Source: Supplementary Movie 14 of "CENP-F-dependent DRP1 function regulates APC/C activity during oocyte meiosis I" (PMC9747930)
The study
The authors work on mouse oocytes maturing in culture through the first meiotic division. They test whether the protein DRP1, best known for mitochondrial fission, has a role in cell cycle control, and how it relates to APC/C, the ubiquitin ligase that marks cyclin B1 and securin for destruction. APC2 is a subunit of APC/C.

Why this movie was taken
It is the extra-APC2 condition in a set of three, next to a control oocyte and an oocyte given Apc2 plus Drp1 mRNA. One living oocyte was injected with Apc2 mRNA to raise APC2, and with eGFP-cyclin B1 mRNA. Green is eGFP-cyclin B1; its brightness reports how much of the tagged protein is present. Single panel, confocal, 40x objective, no other marker. The printed clock is hours:minutes after nuclear envelope breakdown, from 00:30 to 13:00; frames seem to be about 30 min apart (inferred). No scale bar is visible in the frames supplied.

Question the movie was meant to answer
How does the eGFP-cyclin B1 signal behave over time in an oocyte with extra APC2?

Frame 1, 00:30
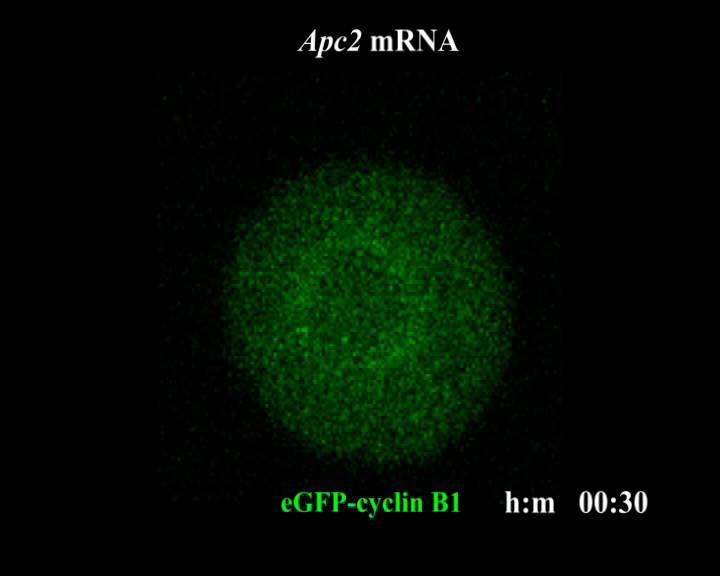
This cell is a mouse oocyte resuming meiosis after its long prophase arrest. Cyclin B1 binds and activates CDK1, and that kinase breaks down the nuclear envelope, condenses the chromosomes and drives spindle assembly. In normal oocytes cyclin B1 builds up over several hours while the spindle assembly checkpoint restrains APC/C. Once the chromosomes are properly attached, APC/C-Cdc20 tags cyclin B1 and securin for the proteasome, so CDK1 activity falls, separase cuts cohesin and the first polar body is extruded. APC2 is the cullin subunit of APC/C's catalytic core, so the experiment asks whether extra APC2 makes this destruction earlier or stronger. The reporter's level is always a balance, because injected mRNA keeps supplying tagged protein while APC/C removes it.

Half an hour after envelope breakdown, the oocyte is a single round cell with no polar body, and it holds a modest, diffuse pool of eGFP-cyclin B1. A stronger, broken ring, a little under 40% of the oocyte's width, surrounds a central area that is itself about a fifth brighter than the outer cytoplasm. The ring probably marks the edge of the former nucleus, where organelles gather: the ER of mouse oocytes is known to form a dense ring around the developing spindle (PMC3637269), though no marker confirms it here. One dim frame cannot separate scant translation from early degradation.

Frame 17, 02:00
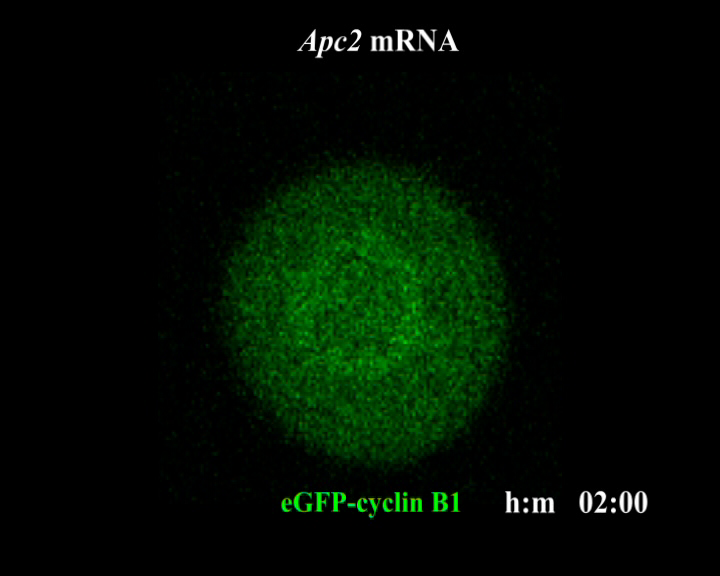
The oocyte is adding tagged cyclin B1 slightly faster than it removes it: the eGFP-cyclin B1 signal rises a little and gradually throughout the cytoplasm by 02:00. Extra APC2 has therefore not produced net cyclin B1 loss in this early window. APC2 works only as part of the whole APC/C with a co-activator, and the spindle checkpoint is probably still restraining Cdc20, as expected this early in prometaphase I. Some turnover could still be hidden beneath ongoing translation, so this small rise does not show that APC/C is inactive.

The central ring persists, uneven but similar in size, well after envelope breakdown. That fits a shell of organelles around the region where the spindle would be assembling better than the envelope itself, though at such low signal organelle autofluorescence could contribute. The oocyte remains round with no polar body.

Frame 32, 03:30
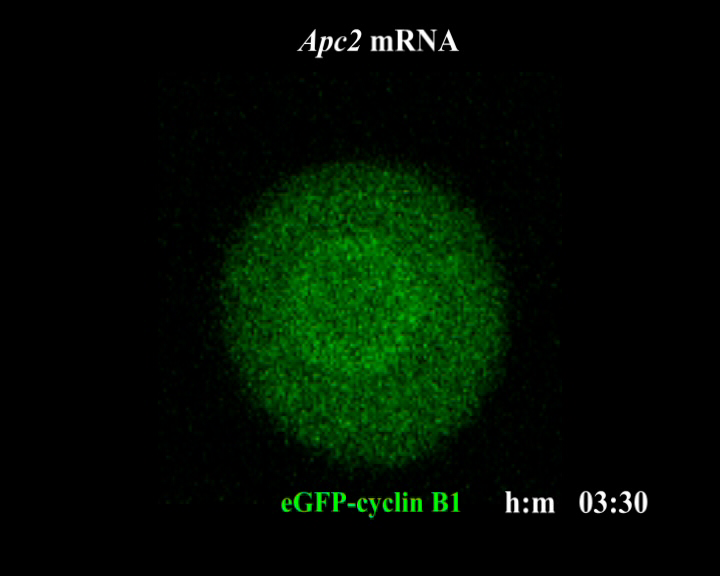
The oocyte keeps making tagged cyclin B1 a little faster than it destroys it. The eGFP-cyclin B1 signal in the outer cytoplasm climbs by about 15% between 02:00 and 03:30, at almost the same pace as in the first ninety minutes. Extra APC2 has therefore still not caused net cyclin loss. This fits a checkpoint that keeps limiting APC/C-Cdc20 while kinetochores find their microtubules, although neither is visible here. A steady climb gives only the net rate, so some turnover could still be hidden beneath translation.

The central pattern brightens along with the rest and is otherwise unchanged: the ring remains slightly brighter than the zone inside it, and that zone remains brighter than the periphery. Noise makes the ring look filled in by eye, but its contrast has not fallen. Organelles held around the region of the forming spindle would give such a stable ring. Some reporter may also sit on the spindle, as cyclin B1-CDK1 does in other cells, but no spindle outline is resolved. The oocyte remains round, with no polar body.

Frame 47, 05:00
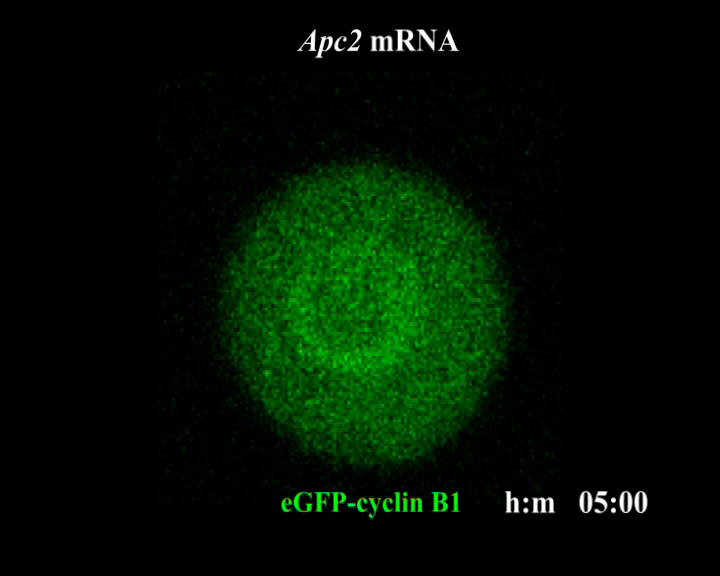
The oocyte goes on accumulating tagged cyclin B1. Its eGFP-cyclin B1 signal climbs by roughly another 14% from 03:30 to 05:00, the same near-constant pace as before. Five hours after envelope breakdown, extra APC2 has still not driven net cyclin loss, so the checkpoint is probably still limiting APC/C-Cdc20. Cyclin B1 normally keeps accumulating through this period, and a near-linear rise is what steady translation with little net destruction would give. The slope also depends on the dose of reporter mRNA, so by itself it cannot show whether extra APC2 has raised turnover.

The ring persists around a slightly dimmer core, and both stay brighter than the outer cytoplasm. A lasting shell of organelles around the spindle region fits, since ER and, outside it, mitochondria are known to surround the meiosis I spindle in mouse oocytes (PMC6959240), but neither is labelled. The oocyte has no polar body, consistent with meiosis I before anaphase.

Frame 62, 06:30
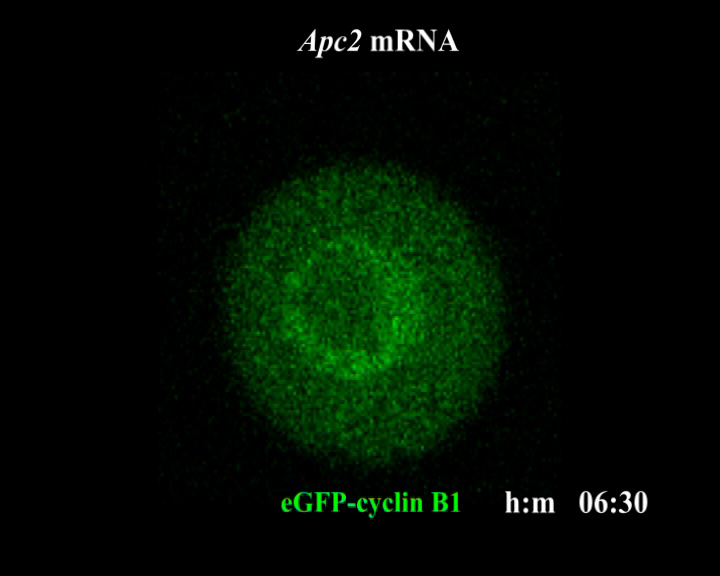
The oocyte has tipped from balance into net destruction of tagged cyclin B1. The eGFP-cyclin B1 signal holds until about 05:30, begins to weaken by 06:00 and falls more clearly by 06:30, across the outer cytoplasm and the core. Probably checkpoint restraint is easing, letting APC/C-Cdc20 outpace translation. In mouse oocytes, excess cyclin B1 can also be degraded before the checkpoint is fully satisfied, so this drop does not prove that anaphase is near. Bleaching should have eroded the signal steadily from the start, so the late onset argues against it, though a focus shift could contribute. Whether extra APC2 advanced the timing needs the control.

The ring keeps most of its brightness while its core darkens, so it stands out more. This strengthens the idea that it is an organelle shell around the spindle region, partly autofluorescent, although a slowly degraded cyclin pool is possible. The oocyte has no polar body yet.

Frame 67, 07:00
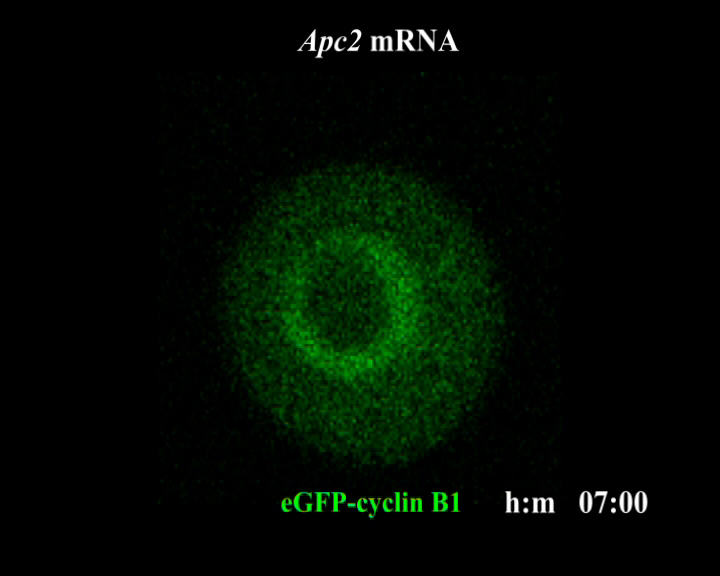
The oocyte is still destroying tagged cyclin B1 clearly faster than it makes it. Over this half hour the eGFP-cyclin B1 signal in the outer cytoplasm falls by about a quarter, roughly the pace of the previous half hour, while the core loses more than a third. Such a sustained, cell-wide loss fits APC/C-Cdc20 feeding the proteasome, probably as the checkpoint weakens. CDK1 activity may be falling too, though only the reporter is seen; in mouse oocytes the free excess of cyclin B1 is destroyed before the CDK1-bound pool (PMC6416240), so reporter loss can run ahead of kinase loss.

The shell barely dims and now forms a smoother, nearly closed oval. The core inside it, brighter than the outer cytoplasm until now, has dropped to about that level or slightly below. As soluble cyclin disappears, an organelle-poor spindle region would look dark and the surrounding organelles would stand out, which supports the shell reading. Faster cyclin destruction on the spindle, described in mitotic cells, could also darken the core. The shell remains well inside the oocyte, with no sign of it reaching the cortex and no polar body, so cyclin loss precedes any visible division.

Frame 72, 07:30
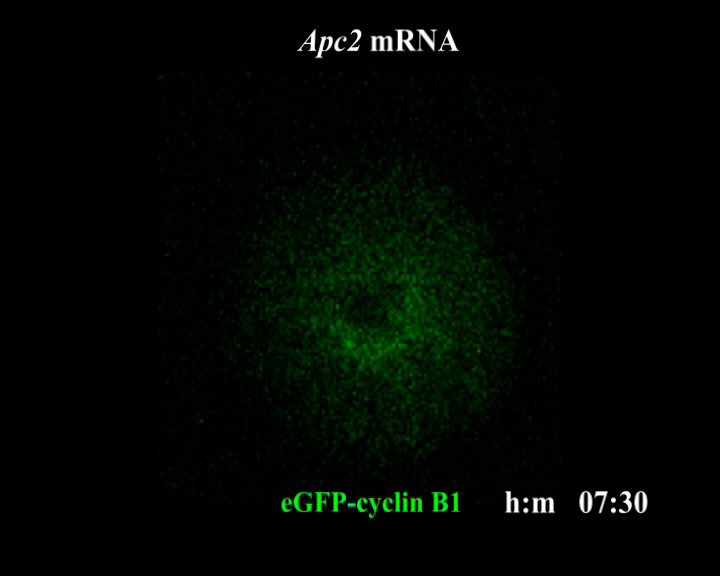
The oocyte loses tagged cyclin B1 in its steepest step so far: within half an hour the eGFP-cyclin B1 signal falls to a faint haze in the outer cytoplasm. This is what fully released APC/C-Cdc20 would do as the proteasome overwhelms continuing translation, and CDK1 activity is probably falling with it. Separase activation would be expected next, but neither chromosomes nor securin is labelled.

The shell dims too, and only an arc on one side remains around a smaller, shifted dark core. In control oocytes of the same study the central organelle-like mass stays bright while the cyclin around it falls, so cyclin loss alone is a poor explanation for this fading. The oocyte's edge has also become blurred and has withdrawn on one side, so the cell or its spindle region has probably moved partly out of the imaged plane, which exaggerates the drop. The shell's breakup therefore cannot yet be taken as spindle migration or anaphase, and no polar body is resolved.

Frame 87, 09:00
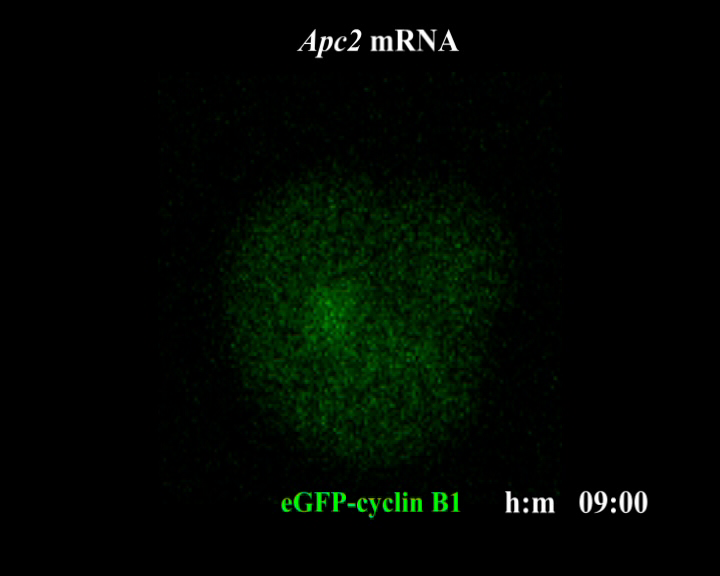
The oocyte passes its low in tagged cyclin B1 and now seems to be starting an asymmetric division. The eGFP-cyclin B1 signal is lowest at 08:00 and only slightly higher at 08:30, so the earlier loss was lasting, although a blurred cell edge means the low may be somewhat exaggerated. In other mouse oocytes anaphase begins about 10 minutes before cyclin B1 reaches its minimum (PMC6168559), so homologues may have begun to separate shortly before 08:00 here, but chromosomes are not labelled. Only traces of the shell remain at 08:00, probably because it has left the imaged plane or dispersed.

By 09:00 the round outline has given way to a broad lobe, set off by a notch in the cortex and a shallower indentation on its other flank. This is probably early polar body extrusion, in which falling CDK1 activity permits anaphase and actomyosin contraction. The lobe is wide and still joined to the oocyte, and without a chromosome marker, cortical deformation without segregation remains possible.

The cytoplasm is already about half again as bright as at 08:30, with a diffuse patch deep inside, away from the lobe. Translation is probably outpacing APC/C again, as expected on the way to meiosis II, though the cell edge also sharpens, so better focus contributes.

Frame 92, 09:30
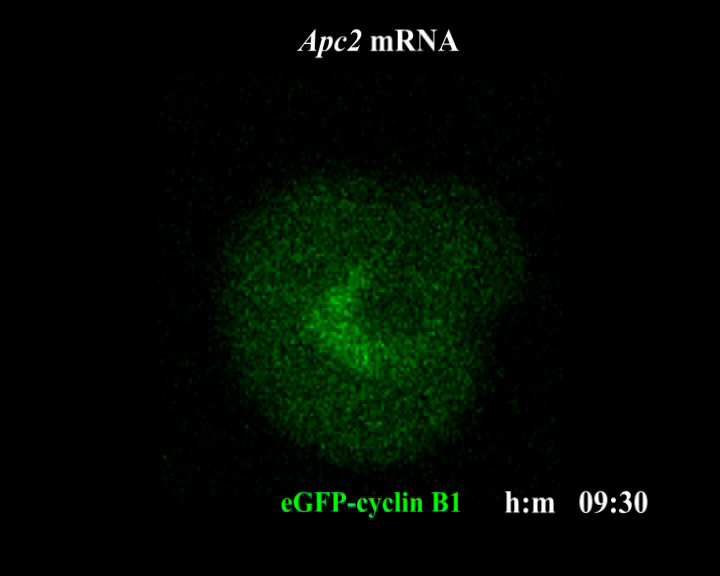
The oocyte is again making tagged cyclin B1 faster than it destroys it. By 09:30 the eGFP-cyclin B1 signal has risen by more than a quarter in the cytoplasm and more strongly deep inside, where the diffuse patch has become a crescent cupping a dimmer zone on the side facing the lobe. A second general rise supports renewed net accumulation, probably as APC/C activity subsides, though refocusing could still contribute.

The dim zone may be the spindle region, with organelles and some cyclin gathered behind its inner end. Mitochondria in mouse oocytes are known to be sparser at the spindle's leading end than at its trailing end (PMC6959240), which would leave a crescent open toward the site of division, but neither is labelled. The crescent is probably the earlier shell seen again as it returns to the imaged plane, so its absence at 08:00 need not mean that it had been destroyed.

Division has not visibly advanced: the lobe stays broad and joined to the oocyte and is still about as bright, relative to the main body, as the same region before division. Its notch is shallower, while the opposite indentation persists. Cytoplasm probably still exchanges freely through the wide neck.

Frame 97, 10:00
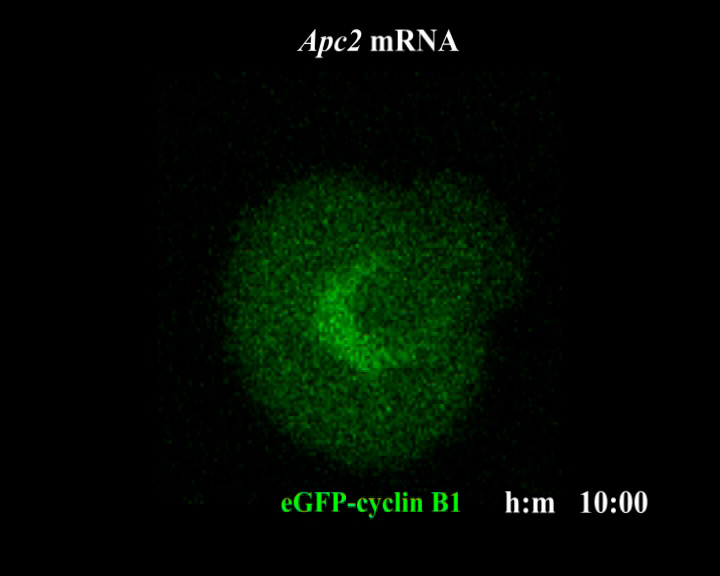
The oocyte continues rebuilding its tagged cyclin B1. The eGFP-cyclin B1 signal rises by about a quarter again through the main cytoplasm, and repeated gains of this size make renewed net accumulation more likely than a passing focus change. APC/C activity is probably subsiding while translation continues, although the level is still well below its earlier peak.

The crescent becomes smoother and its arms reach further around the dim zone, still opening toward the lobe. This fits organelles cupping the inner side of an off-centre spindle region, but a slightly different optical plane could also reveal more of the same shell.

The cortical notch deepens, so indentations flank both sides of the lobe, as a working furrow would produce. The lobe also gains less reporter than the main body over this half hour, a first hint that exchange through its neck is narrowing. However, it remains broad and openly joined to the oocyte, and no separate polar body or chromosome segregation is visible.

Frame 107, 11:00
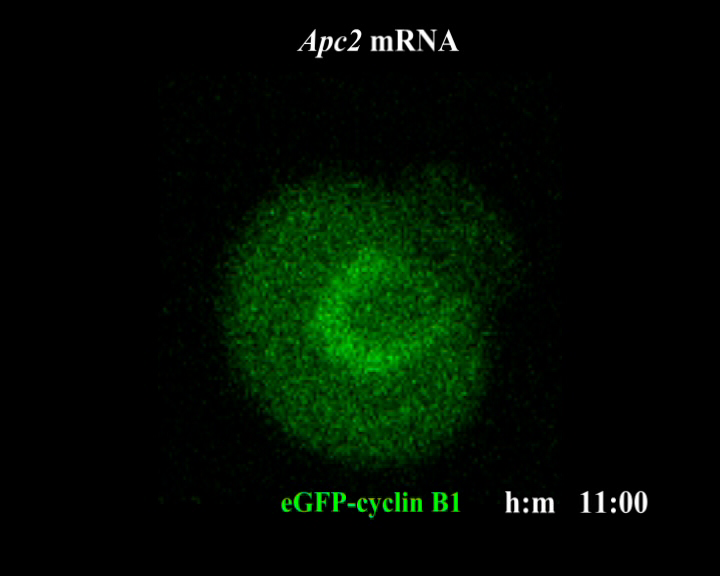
The oocyte keeps rebuilding tagged cyclin B1, and the gain is now clear. From 10:00 to 11:00 the eGFP-cyclin B1 signal rises by about a third through the main cytoplasm, with gains in the crescent and the once-dimmer zone it cups. A run of gains with a sharp cell edge makes a focus change an unlikely sole cause. APC/C activity has probably subsided enough for translation to win, as normally happens on the way to meiosis II, so extra APC2 has not kept destruction dominant.

The lobe hardly shares the rise: it gains only a tenth or so, looks dimmer than the main body from 10:30, and the notch persists. A furrow that restricts exchange could produce this difference, which supports polar body extrusion over a simple bulge. However, the lobe could be thinner or partly out of focus, and no complete boundary is resolved.

The crescent's lower arm lengthens toward the lobe's base while its closed end stays deep in the oocyte. Organelles may be enclosing a spindle region there, but chromosome segregation remains unseen.

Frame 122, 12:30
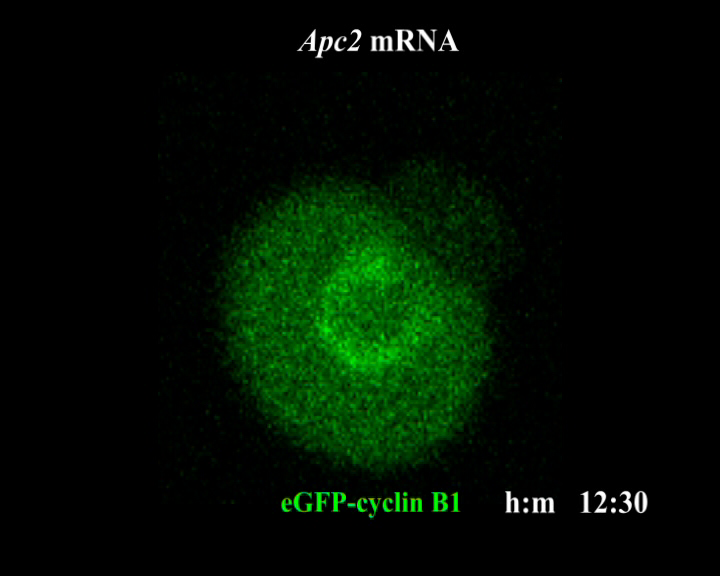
The oocyte now appears to be separating its first polar body while tagged cyclin B1 goes on accumulating, as expected on the way into meiosis II. From 11:00 to 12:30 the eGFP-cyclin B1 signal rises by about 15% through the main body, more slowly than in the preceding hours, but the lobe gains nothing and ends slightly dimmer. An edge between the two, running from one flanking indentation to the other, becomes visible from 11:30 and is distinct by 12:30. New reporter made in the oocyte probably no longer exchanges freely with the lobe, as a constricting furrow would cause. The lobe could still be partly out of focus, and neither a finished midbody nor segregated chromosomes can be seen. It spans a little under half the oocyte's diameter, near the upper end of the normal range reported for mouse first polar bodies (PMC7341875).

The crescent's arms curl inward beside the new boundary, leaving a shorter, almost closed ring inside the oocyte. Organelles may be regathering around a meiosis II spindle that stays in the oocyte, though a focus shift could also close the ring.

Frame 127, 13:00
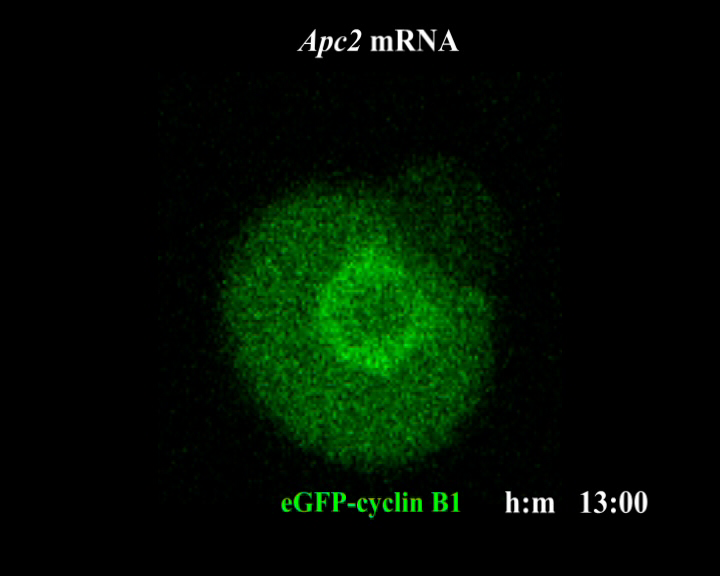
The oocyte is settling its rebuilt cyclin B1 at a level close to its earlier peak, as expected on entry into meiosis II: eGFP-cyclin B1 in the main cytoplasm rises only about 3% by 13:00. Translation and APC/C-driven destruction are probably approaching balance again. In normal mouse oocytes Emi2 restrains APC/C at this stage, and oocytes without it fail to establish metaphase II arrest (PMC4418673), but it is not tested here.

The lobe stays dim behind a persistent boundary, with about 40% of the main body's signal, which supports a first polar body largely cut off from new reporter. Control oocytes of the same study also have a dim polar body, so this is not a mark of extra APC2. Completed abscission and chromosome segregation remain unproven.

The ring closes on the side facing the polar body and becomes thicker and more even. Organelles and associated cyclin may be enclosing a meiosis II spindle, although a focus shift could contribute.

Over the whole movie, this oocyte with extra APC2 accumulated cyclin B1 until about 05:30, destroyed most of it by 08:00, then rebuilt it. Net destruction by APC/C was therefore temporary.

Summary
The oocyte's cyclin B1 level reflects a balance: injected mRNA supplies tagged protein, and APC/C marks it for the proteasome. From 00:30 to 05:30 supply led, and the signal climbed at a near-constant pace by about 60%, probably while the spindle checkpoint restrained APC/C-Cdc20. Net loss was visible by 06:00, ran steadily to 07:00, took its largest step by 07:30 and reached a low at 08:00. The accompanying fall in CDK1 activity, which would permit anaphase, is inferred.

A broad lobe appeared by 09:00. From about 10:00 it gained far less reporter than the oocyte, and a boundary visible from 11:30 marked off a probable first polar body of near-normal width. Tagged cyclin was already rebuilding in the oocyte by 09:00 and neared its earlier peak by 13:00, with the rise slowing, as expected on entry into meiosis II. An internal ring persisted early, faded from 07:30 as the cell edge blurred, returned as a crescent and closed by 13:00. It is probably organelles, with some associated cyclin, around a spindle region. Chromosomes and spindle were unlabelled.

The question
With extra APC2, tagged cyclin B1 accumulates until about 05:30, is largely destroyed by 08:00, and returns from about 09:00. The oocyte does not destroy cyclin continuously; net loss is confined to one window and precedes the probable polar body.

The set's control oocyte peaks near 08:00 and reaches its low near 11:00, so loss begins about 2.5 hours earlier with extra APC2. It also goes deeper: the outer cytoplasm falls to about a quarter of its peak, against about half in the control, though blur near the low exaggerates the difference. The fall takes a similar time, 2.5 to 3 hours. The oocyte given Apc2 plus Drp1 mRNA keeps rising until about 09:30, then loses only about a fifth by 13:00 and shows no polar body, so added DRP1 goes with lost destruction there. Tagged securin likewise peaks earlier with extra APC2 (about 05:15) than in its control (about 08:00).

These movies fit earlier and stronger APC/C activity with extra APC2, but do not prove it. Each is one oocyte, and another control in the same study also peaks near 05:30, so oocytes vary by as much as the apparent effect. That control too falls only to about half, so depth separates the Apc2 oocyte better than timing does.

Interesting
First, the probable polar body stays dim while the oocyte's cyclin recovers (clear by 11:00, stark at 13:00). Controls show the same, so it is not an APC2 effect. It may have lost exchange with the oocyte and translate little, or keep APC/C active. Photobleaching the oocyte's eGFP would test exchange, and a stable co-injected fluorescent protein would control for thickness and focus.

Second, the ring opens toward the lobe at 10:00 and closes by 13:00. Organelles may trail the dividing spindle and then regroup around a meiosis II spindle. In controls the central mass stays bright as cyclin falls, so it is not simply soluble cyclin. I am moderately sure the remodelling is real. Imaging mitochondria, ER, tubulin and chromosomes in z-stacks would test this, with an uninjected oocyte to measure autofluorescence.

Third, cyclin returns about three times faster between 08:30 and 10:30 than it first accumulated, and both controls also refill faster than they first filled. Translation may have increased, or APC/C turnover may now be lower than in prometaphase; part of the early rise here is refocusing. Blocking translation or the proteasome at 09:00 would separate these causes.

